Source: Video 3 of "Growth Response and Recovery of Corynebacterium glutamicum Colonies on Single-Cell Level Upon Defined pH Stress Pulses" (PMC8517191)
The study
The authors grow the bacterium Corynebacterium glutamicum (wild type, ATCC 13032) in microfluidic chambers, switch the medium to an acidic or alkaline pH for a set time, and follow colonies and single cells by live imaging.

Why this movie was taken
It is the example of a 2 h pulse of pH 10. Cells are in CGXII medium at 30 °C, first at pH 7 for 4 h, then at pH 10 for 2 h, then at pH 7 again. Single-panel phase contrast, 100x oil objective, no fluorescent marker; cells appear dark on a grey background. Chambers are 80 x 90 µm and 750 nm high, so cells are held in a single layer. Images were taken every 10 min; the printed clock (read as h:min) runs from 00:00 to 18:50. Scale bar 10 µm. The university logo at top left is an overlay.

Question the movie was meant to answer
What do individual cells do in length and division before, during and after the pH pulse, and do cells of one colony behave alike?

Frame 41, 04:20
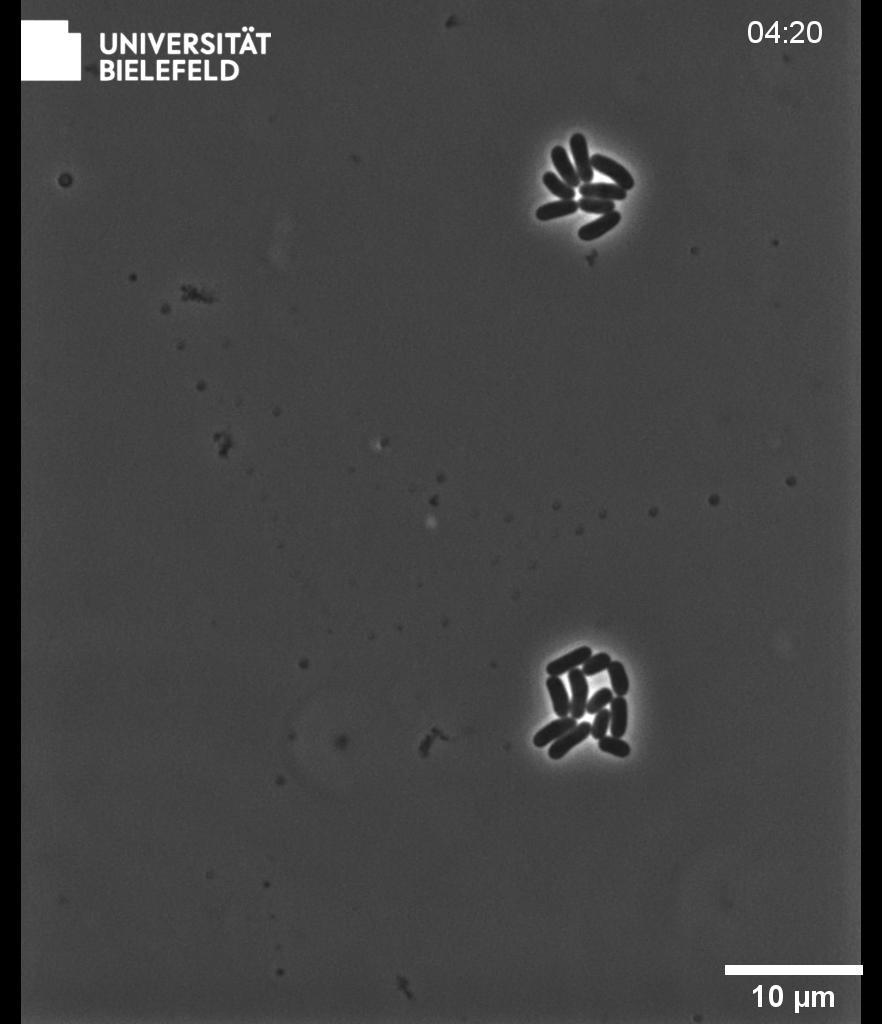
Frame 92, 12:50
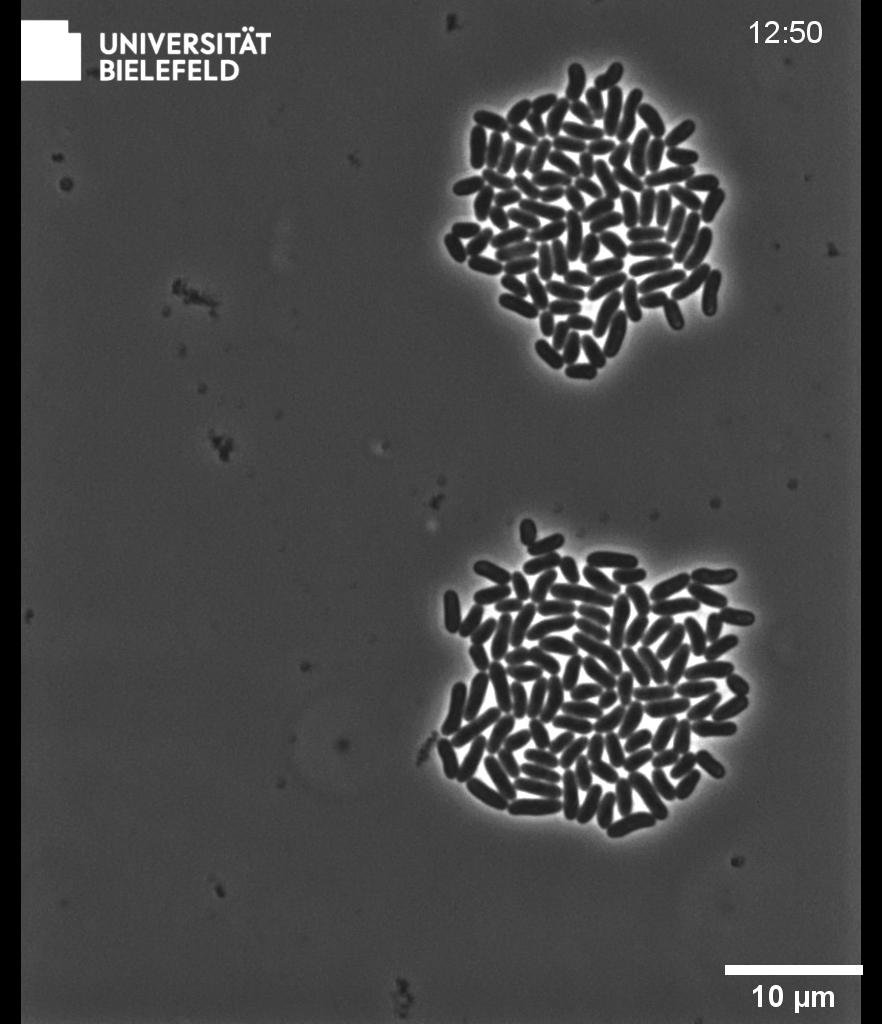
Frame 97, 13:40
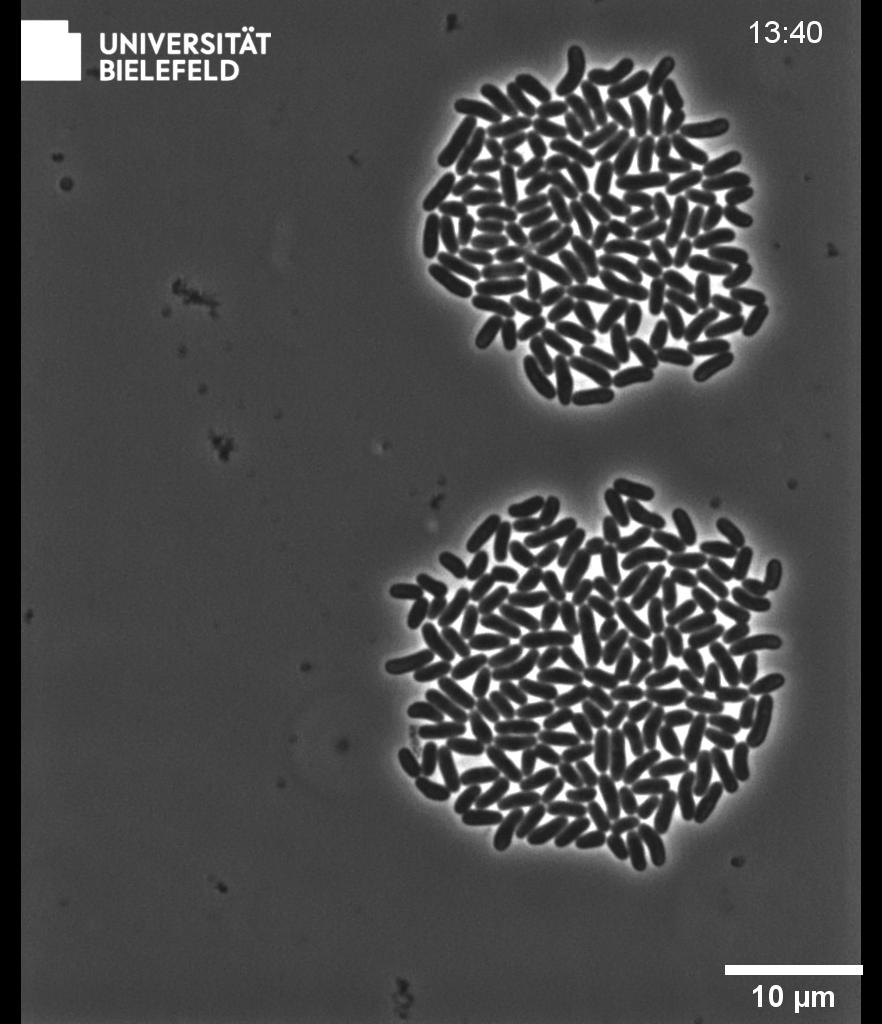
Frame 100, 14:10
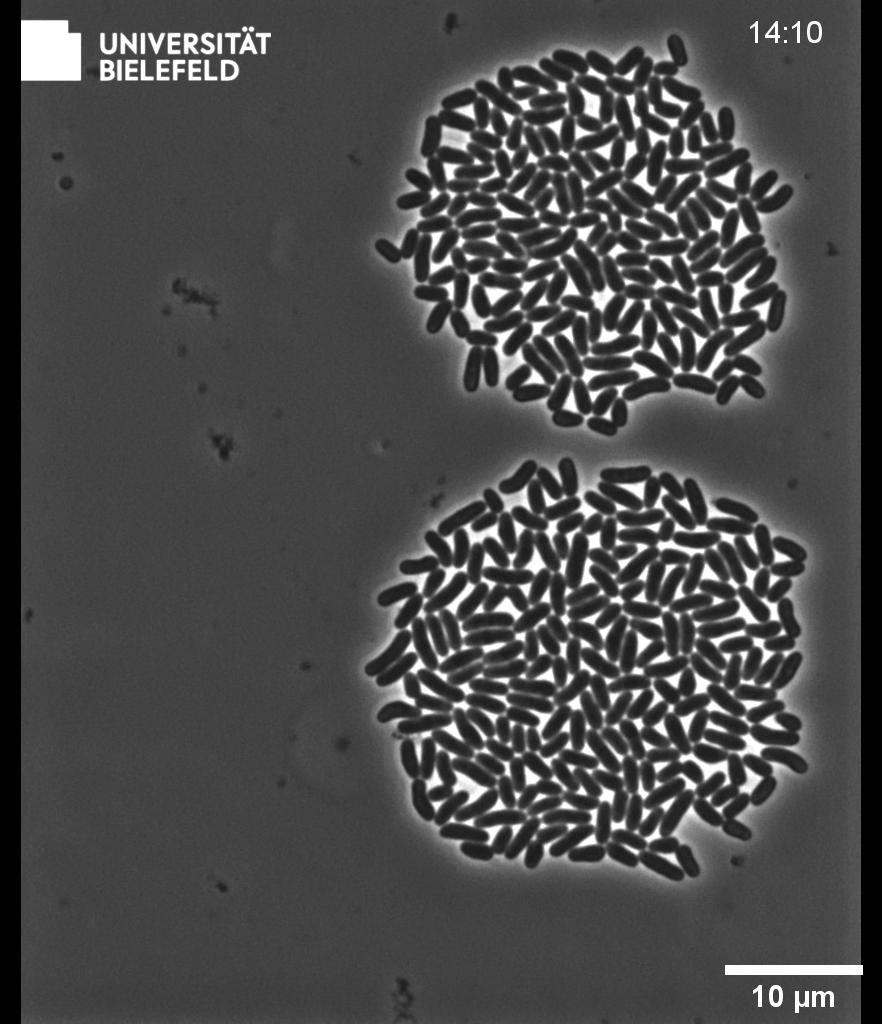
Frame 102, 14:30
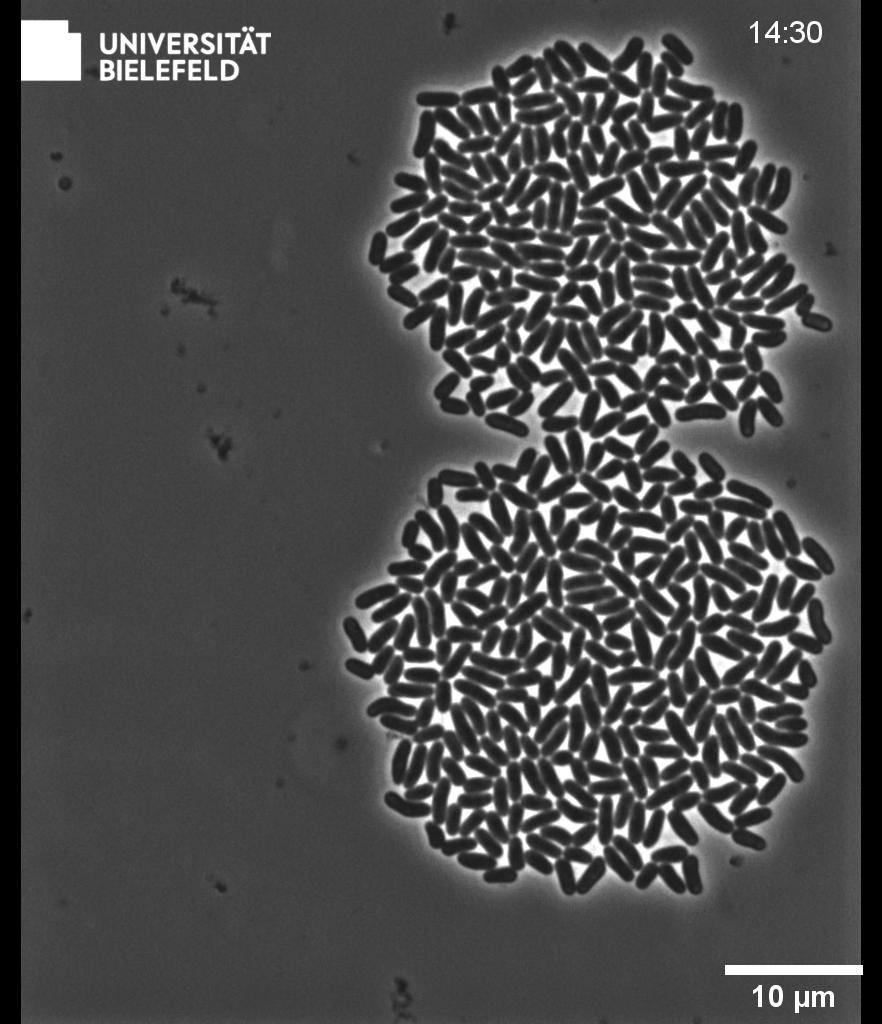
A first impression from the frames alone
The growth arrest outlasts the pH 10 pulse by over an hour and costs about as much time as the pulse. Seen: pH 7 returns at 06:00 by schedule, but the clusters at 06:20 and 06:50 match those at 05:50. By the notes, net elongation starts at about 07:10 to 07:30, the first division is at 07:30, and full growth rate is reached only at about 10:00. Inference: growing from 8 to about 40 and from 11 to about 47 cells by 11:20 is about 2.3 and 2.1 doublings. At 80 min per doubling this takes about 170 to 185 min of the 320 min available, so about 2.3 h of growth was lost after the pulse. The block set in within 10 to 20 min, so onset and exit are asymmetric. Membrane pH re-equilibration alone should probably be faster, which points to repair, resynthesis, a dormancy-like state or ion imbalance. Slow medium exchange by diffusion inside the chamber could contribute, but the fast onset argues against it.

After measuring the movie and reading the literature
Bacteria stay stalled after the alkaline pulse ends
After two hours at pH 10, all 19 Corynebacterium cells in this movie stayed undivided and nearly still for over an hour in normal medium, and the two colonies lost about 2.3 hours of growth, a lag the source paper already measures and plots.

The cause of this delay cannot be tested from these files: there is no tracer, no pH sensor and no second pH 10 movie. What can be tested, the delay itself, is real.

Both colonies stop growing within about ten minutes of the scheduled switch to pH 10. After pH 7 returns at 06:00, 19 of 19 cells stay undivided through 07:20. Eighteen of 19 first divide between 07:30 and 09:40, and one only at about 11:40-12:10. Area grows at 7-8% of the earlier rate from 06:20 to 07:10, at roughly half rate to 09:00, and at full rate from about 09:30. Extrapolation gives 2.32 h and 2.27 h lost, matching the reader's estimate. So the standstill is nearly, not wholly, complete, and recovery is gradual and uneven between neighbours.

The reader argued that cells, not plumbing, cause the delay. I agree at about 85%. The strongest support comes from the paper: lag grows from about 2.8 h to 18 h with longer pulses, which a fixed exchange delay would not do. Fast onset and the spread among neighbours also fit. A small step in apparent area at 06:10 in 2 of 2 colonies may mark the medium's arrival, but it depends on the threshold, and a stage shift and a dip in debris contrast coincide with it. In the 2 h pH 5 movie one cell divides by 06:10 and area rises, yet that colony also runs slowly for two hours and some cells do not move on; it shows that medium can arrive promptly, not that acid-treated colonies recover at once. Repair, resynthesis, dormancy and ion imbalance are untested.

'About as much time as the pulse' holds for this one case. Figure 3D shows about 16 h lag after a 6 h pulse, so it is not a rule.

None of this is new. The paper reports the lag in text, plots it in Figures 3D, 4D and 5F/H, and prints this very colony in Figure 5B. It also discusses repair, compromised proton motive force and a slow genetic response. Supplementary figure images could not be displayed.

A caution on the files: Video_4, titled 6 h pH 10, is the same footage as Video_2, titled 6 h pH 5 (44 of 44 sampled frames). One was presumably mislabelled or wrongly uploaded. This says nothing about the plotted data.

Verdict: observation confirmed, cell-based lag likely, mechanism open, already published in the source paper.

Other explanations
Slow or incomplete return of pH 7: against it, duration-dependent lag, fast onset, neighbour spread; not excluded without a tracer. About 8%.
Flow disturbed by magnesium precipitate at the pH 7/10 boundary (paper's own warning): no crystals noticed in viewed frames; channel not in view. About 3%.
Clock or schedule offset: arrest falls right after 04:00. About 2%.
Threshold or focus artefact: 19 of 19 undivided to 07:20 by eye is independent of threshold. About 2%.
The reader's refuter, 'areas showing growth from 06:10': partly met, at 7-8% of normal from 06:20; could be slow elongation, re-swelling or changing edge contrast. It softens the word arrest but leaves about 2.3 h lost.

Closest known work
PMC8517191 (opened; source): same experiment, same colony, same lag, plus duration series. What is left as new is only a time-cost figure (2.3 h) and the gradual return of rate, both small additions.
PMC2807442 (opened in passages): C. glutamicum keeps internal pH 7.5 +/- 0.5 at external pH 6-9; growth falls sharply above 9. Fits arrest at pH 10; no pulse recovery in the passages read.
PMC13155453 (not opened, search abstract only): M. smegmatis, delayed regrowth after an inhibitor is removed; different stress.
Wilks et al. 2009, B. subtilis, longer lag after an alkaline shift: only as cited in the source paper.

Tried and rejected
Video_4 as a pH 10 repeat: rejected. With one fixed shift, 44 of 44 sampled Video_2 frames match the same-numbered Video_4 frame better than the frame before or after (median r 0.958, min 0.746; unrelated movie 0.07). An earlier test had one exception: at frame 50, when cells are still, the next frame matched slightly better, 0.9958 against 0.9944. Which title is right cannot be read from pixels; regrowth within a few hours suits the paper's pH 5 lag (about 5 h) better than pH 10 (about 16 h).
Upsampled box areas: noisy from cells touching box edge and size cut-off; not used for rates.
Per-cell lengths: 12 of 19, imperfect; direction only.
My first draft said all debris was unchanged and that Video_1 regrew promptly as a colony; both were too strong and are narrowed. It also left two bottom cells' divisions unfollowed; now followed.
B.3 in Figure 5F (about 6.2 h, starting near 2.2 um) does not fit the cell labelled B.3 in 5B, which divides at 09:10; the late short lower-right cell fits better. Possible label mismatch, not proven.

